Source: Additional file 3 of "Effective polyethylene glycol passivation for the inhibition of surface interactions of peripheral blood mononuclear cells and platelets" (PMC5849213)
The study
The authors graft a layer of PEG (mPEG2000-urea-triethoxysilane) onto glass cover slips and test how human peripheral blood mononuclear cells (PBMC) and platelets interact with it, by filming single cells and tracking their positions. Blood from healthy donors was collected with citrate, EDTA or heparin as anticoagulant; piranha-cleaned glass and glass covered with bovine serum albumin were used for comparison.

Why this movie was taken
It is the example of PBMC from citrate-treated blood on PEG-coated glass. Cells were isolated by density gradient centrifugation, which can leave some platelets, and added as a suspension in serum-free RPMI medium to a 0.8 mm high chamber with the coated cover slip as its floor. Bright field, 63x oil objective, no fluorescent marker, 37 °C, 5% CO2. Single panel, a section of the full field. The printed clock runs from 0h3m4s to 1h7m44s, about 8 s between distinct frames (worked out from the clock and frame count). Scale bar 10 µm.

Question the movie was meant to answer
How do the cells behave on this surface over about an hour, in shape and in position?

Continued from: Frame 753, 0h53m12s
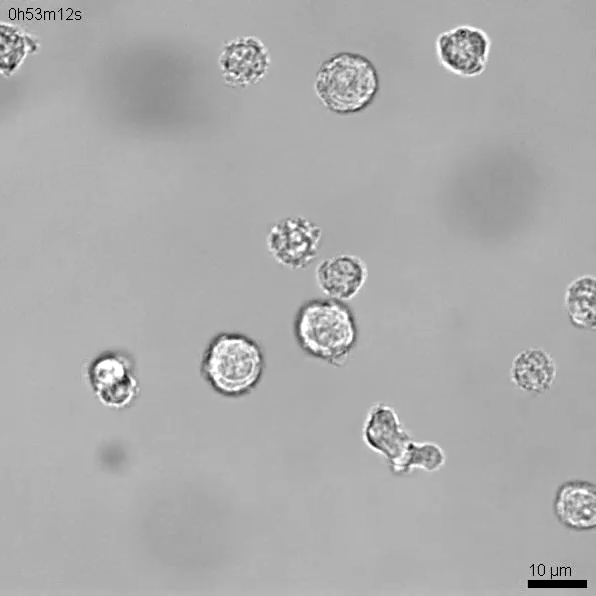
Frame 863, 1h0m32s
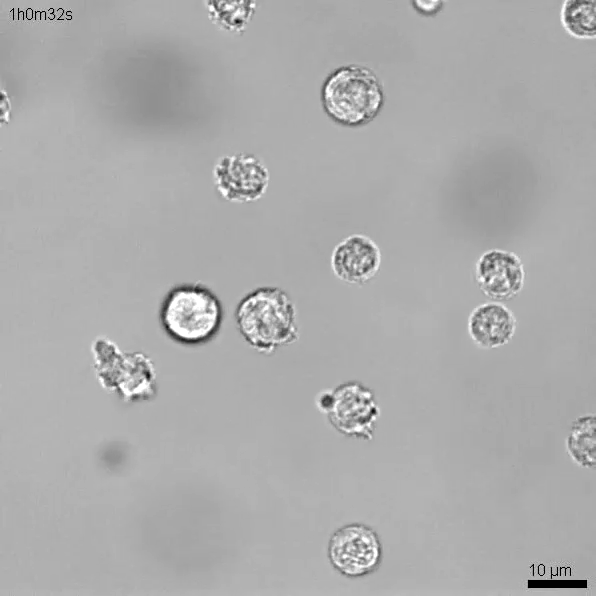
The leukocytes still renew their shapes at one hour, but most of their travel again looks passive. The granule-marked cell lost its tail within about 80 s and stayed nearly in place while round. From about 57 min it roughened, stretched and moved about 10 µm with a narrow knob behind. Its poles then swapped once more: between 59m36s and 1h0m16s the trailing knob swelled into the round main body, while the old front shrank to the small dark bead it now carries. Cortical contraction at the front probably pushed the cytoplasm rearward through the neck.

Compact cells mostly shared a drift: one on the right went about 15 µm, and the two large lower cells about 10 µm each, meeting neighbours and separating without sticking. One of these became bright and dark-rimmed while others stayed in focus, perhaps lifting off the PEG. The lower-left cell wandered about 10 µm out and back, changing between lobed, round and frayed. None has flattened.

Correction: tail-behind travel is weaker evidence for crawling than I suggested, because a round neighbour matched the granule-marked cell's latest run in distance and direction.

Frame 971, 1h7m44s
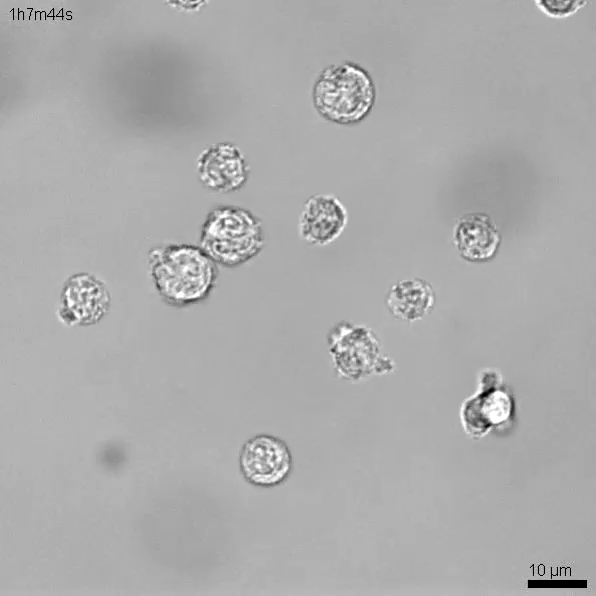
After more than an hour on PEG, the leukocytes remain round-bodied, motile in their cortex and unspread, so actomyosin still builds polarity that the surface does not stabilise. The lower-left cell was two-lobed, then round, then two-lobed again, at least three times in seven minutes, consistent with contraction gathering and pushing out cytoplasm without lasting adhesion. The granule-marked cell drew its bead back into the body within about 30 s, then became two-lobed again by 1h1m44s.

Drift explains much of the travel: the lowest cell went about 21 µm while staying round, and the right-hand pair, almost touching at first, separated until their centres lay about 15 µm apart. Self-driven movement may add to it. The right-edge cell, round at 1h4m8s, became lobed with a knob and moved inward about 10 µm in its last 2.5 min, against 3–6 µm for nearby compact cells. Its knob first trailed, then swung aside as one lobe turned bright, perhaps lifting off the PEG.

The dark-rimmed large cell looked ordinary again within 16 s, so that state was brief and reversible. It now touches its large neighbour after a gap.

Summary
Leukocytes, probably mostly lymphocytes with some monocytes, settled onto the PEG layer as round cells 8–10 µm across (0h3m). Their cortex was soon active: small bumps and tapers appeared by about 4 min, and waists, lobes and knobbed tails by 24 min. Most of these shapes reversed within one or two minutes, though the stalked cell kept one tail for about 13 min, from 0h35m36s until it left the field. Actomyosin probably built each polarity, but no protrusion became a lasting flat lamella.

Round cells jittered about 1 µm every 8 s, as expected from thermal motion of cells that are not firmly attached, and drifted together, up to about 20 µm in several minutes. Polarised cells went little farther: about 3.0 µm in 64 s (median), against 2.7 µm for round ones. Two cells stayed local: the large top cell throughout, within about 3 µm, and the central cell until about 52 min, when it came free. Pairs met and parted without durable sticking. At 1h7m44s the cells were still compact, unspread and changing shape, so the PEG allowed polarity but apparently did not support stable adhesion.

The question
The movie answers the shape part clearly: over an hour the cells stay unspread, yet many switch repeatedly between round and polarised forms (compare 0h3m4s, 0h24m0s, 0h37m52s, 0h47m12s and 1h7m44s). In the paper's bare-glass movie, by contrast, some cells become flat discs about 20 µm across, and on albumin some spread thin lamellae; cells from EDTA blood on PEG look much like these. It answers the position part only partly. Most cells keep moving, while the top cell stays put, which argues against stage drift. Drift and thermal jostling account for most travel: from 38 to 47 min the stalked cell went 29 µm, but a round cell went 26 µm in nearly the same direction. The stalked cell's last run, to 0h48m56s, outpaced its neighbours and is the best case for self-driven movement. Even that need not mean grip, since T lymphocytes and neutrophils can swim in suspension (reviewed in PMC12148041). Bright field cannot show adhesion, and the anticoagulants would need quantitative comparison.

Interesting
1. Cytoplasm moved from one lobe to the other, swapping main body and tail (47–53 min, and again near 1h0m). Cortical contraction may polarise cells without firm adhesion. The shape change is clear, the mechanism only probable. Live actin and myosin imaging, with blebbistatin or ROCK inhibition, would test it; contact imaging (interference reflection) would show any grip.

2. The large top cell and, until 52 min, the central cell jittered over 8 s almost as freely as their neighbours, yet never strayed more than about 3–4 µm from one spot, whereas other cells kept spreading with time. That fits a loose tether or shallow trap rather than flat adhesion, and the central cell's release shows it can fail. I am confident of the confinement, unsure of its cause. Gentle controlled flow, followed by mapping protein at those spots, could test this.

3. The largest cells were mostly round while smaller ones often polarised, but the veiled cell breaks the rule: it was polarised in about three quarters of frames before 33 min and almost never afterwards, though among the largest. Polarity may therefore be a state that switches rather than a fixed cell type. Few cells were seen, so confidence is low. CD3, CD19 and CD14 labelling with shape tracking across many cells would test it.

